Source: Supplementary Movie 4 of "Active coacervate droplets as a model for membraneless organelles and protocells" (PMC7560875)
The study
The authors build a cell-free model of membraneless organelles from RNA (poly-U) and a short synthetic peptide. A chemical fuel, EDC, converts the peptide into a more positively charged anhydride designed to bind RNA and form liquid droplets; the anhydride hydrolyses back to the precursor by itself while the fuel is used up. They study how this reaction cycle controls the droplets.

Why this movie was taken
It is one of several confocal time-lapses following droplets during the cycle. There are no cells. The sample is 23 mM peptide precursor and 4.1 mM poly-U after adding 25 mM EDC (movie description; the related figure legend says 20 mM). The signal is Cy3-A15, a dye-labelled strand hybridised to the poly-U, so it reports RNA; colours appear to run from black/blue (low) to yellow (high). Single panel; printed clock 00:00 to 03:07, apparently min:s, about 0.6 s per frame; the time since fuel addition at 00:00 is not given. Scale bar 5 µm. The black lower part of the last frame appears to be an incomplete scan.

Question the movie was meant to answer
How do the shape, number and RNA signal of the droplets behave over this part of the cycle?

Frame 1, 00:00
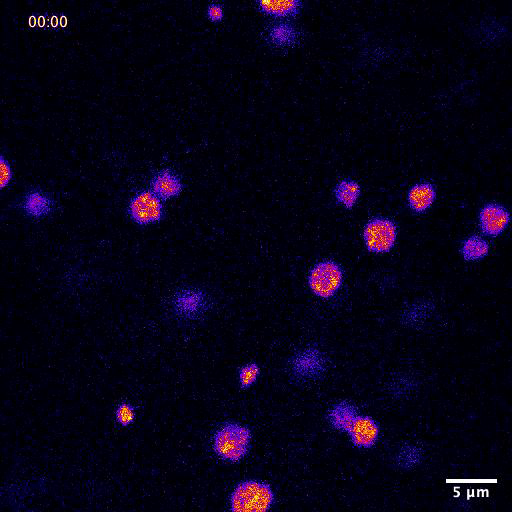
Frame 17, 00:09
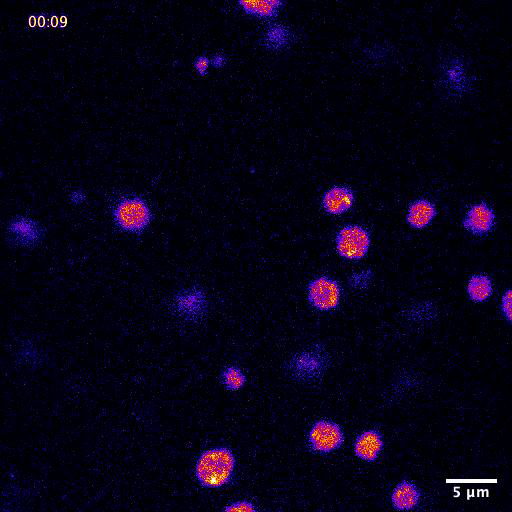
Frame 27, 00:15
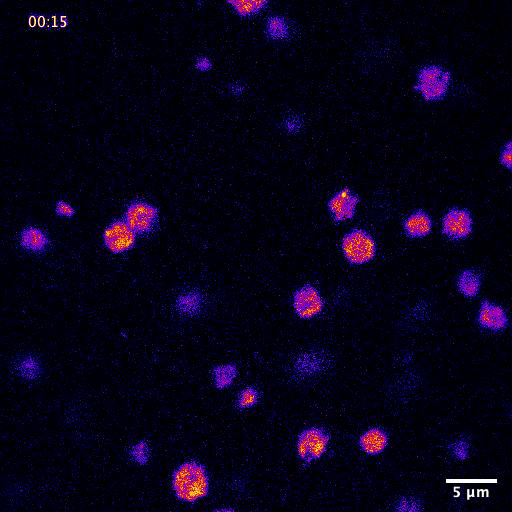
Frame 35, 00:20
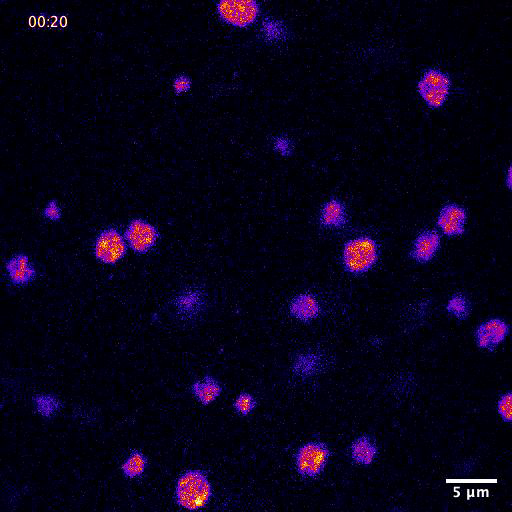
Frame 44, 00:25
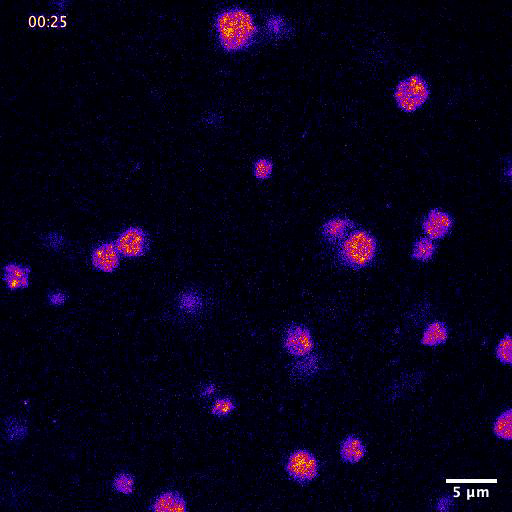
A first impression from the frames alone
The last RNA-bearing remnants sit where four faint hazes lay from the first frame, so the survivors may be a separate surface population. Seen: at 00:00, four blurred patches, two of them barely above background, lie at four sites. The late fixed bodies occupy the same places to within about 1–2 µm, while mobile droplets cross the field. The hazes sharpen gradually, mainly between about 01:25 and 02:13. The notes linked only the left-of-centre patch to a frame-1 droplet. Inference: these are droplets on a surface, initially out of focus, and they outlast the suspended ones. Either the surface slows RNA loss or the focal plane drifted toward the surface. If focus drifted, part of the apparent switch from large round droplets to small ragged remnants would be a change in the population sampled.

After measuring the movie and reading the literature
Late fixed RNA specks probably entered focus
In this one movie, six motionless RNA remnants lie where blurred patches already sat at the start, most likely because the focus drifted toward droplets that were fixed in place, probably on glass, so part of the apparent change in droplets is a change in which layer was filmed.

Two limits come first. There is no z-stack or reflection image, so focus and glass are inferred. Survival on and off the surface could not be compared, and the pattern appeared in 0 of 2 other testable movies; Movie 1 could not be tested.

The droplets in this cell-free RNA-peptide system lose RNA and break up as their fuel runs out. The first reader noticed that motionless late bodies lie where faint blurs lay at the start. That is correct for 4 of 4 named sites, and I found two more, matching within about 0.5-2 µm; 2 of the 14 strongest late peaks have no early partner. The early and late stationary maps correlate at 0.59-0.65, against at most 0.29 for large shifts; maps dominated by moving droplets do not match.

The time course suggests focus. Around 00:27-00:34, 6 of 6 blurs dim by 62-79%, while bright in-focus droplets change by about 7%. Bleaching or a laser change would have hit both. The blurs return and sharpen, and 4 of 6 become 3-4 times brighter than at the start while the field's total signal halves. Objects losing RNA should not brighten so; objects coming into focus should. Fixed fine specks also appear late, from 1-5 to 72, although settling fragments could add to these.

Some measurements do not fit neatly. Two sites end dimmer than they began, recovery is staggered, and one site starts fading early. Tilt or different heights could explain this, but neither was measured. I put a focus change relative to a fixed layer at about 80%, and glass at about 70%.

That these droplets outlast suspended ones is not established. Moving remnants persist to the end, and the fixed bodies fade too. Nor are they simply unchanged survivors: a compact body leaves the left site around 02:16 while grains stay, and lower-centre material splits and drifts.

Fragmentation is not an illusion: one in-focus droplet turns ragged and breaks into grains under view, as in Fig. 4d,e. But counts, sizes and brightness across this movie probably mix decay with a change of plane.

The source passages, Figs 3 and 4 and review file, as searched, mention neither fixed sites nor focus. Condensate adhesion to glass is known (PMC11145189), and surviving grains have been attributed to solid speckles of long poly-U (PMC13485242). What is left is an imaging caution about one movie. A z-stack with a reflection channel, comparing matched droplets on and off glass, would decide the rest.

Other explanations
1. Surface slows RNA loss (the reader's first alternative): about 12% as a real contributor. For: at threshold 160, late peaks are about 2:1 in static areas (21 versus 10). Against: confounded with focus; moving remnants coexist; fixed signal declines too.
2. Fragments settle onto the glass late: about 10% as the main cause, about 35% as a contributor to the specks. For: specks appear when fragments are abundant; bodies reach or leave some sites. Against: does not explain the joint dimming at 00:27-00:34 or hazes at the same sites from the first 60 frames.
3. Laser, gain or bleaching change: below 3%; bright droplets changed about 7% while 6 of 6 hazes fell 62-79%.
4. Splice or duplicate frames: below 2%; neighbouring frames around the dip correlate 0.80-0.92, no duplicates, clock continuous.
5. Chance overlap of mobile droplets: below 1% for the whole map, though not excluded for a single site.
6. The whole shape change is a plane-shift artefact: about 5%. One large, slowly moving in-focus droplet near (190,140) becomes ragged and breaks into grains over frames 150-252.

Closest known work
Nearest opened: PMC11145189: condensates adhere to glass; adhesion alters material properties and gives background; PF127 on hydrophobic glass reduces it. Same: surface-held condensate material as an imaging problem. Differs: other systems, no fuel-driven decay or focal drift. Left as new: only that Movie 4 of the source paper probably contains such a layer, which enters focus as the droplets decay.
PMC13485242 (opened): related hexapeptides; attributes longer-lived fragments to solid speckles of long poly-U inside droplets. Same: grains outlive the droplet. Differs: polymer-length explanation, no fixed sites or surface.
PMC9400878 (opened): same peptide family in microfluidic droplets; coacervates decay simultaneously whatever their volume. Differs: confined volume; no surface comparison in the passages read.
PMC10586374 (search listing only): low-tension droplets wet slides; repellent coating proposed.
PMC7560875 (source; passages read).

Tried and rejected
Frame 1 alone, mean and 90th-percentile projections as early maps: weak or no match. A first combined analysis gave no output and was redone. Static texture in Movies 2 and 3: no late rise; their late-reference correlations are raised only in blocks overlapping the reference. Movie 1 clip-by-clip test failed at cut detection; the pooled r of 0.68 against a null maximum of 0.69 is not evidence. Peak persistence over 7 s rises from 0.08 to 0.41 (threshold 120), but counts include texture within droplets, so absolute counts are not used. The possible seventh and eighth sites are not counted: one trace is contaminated by passing droplets and the other was not measured. I looked for Fig. 4d in Movie 4 by eye and could not identify it. Two searches for surface-held condensate residues or slower dissolution found no match. Colours were summed over RGB, so values are display units, not linear intensity.

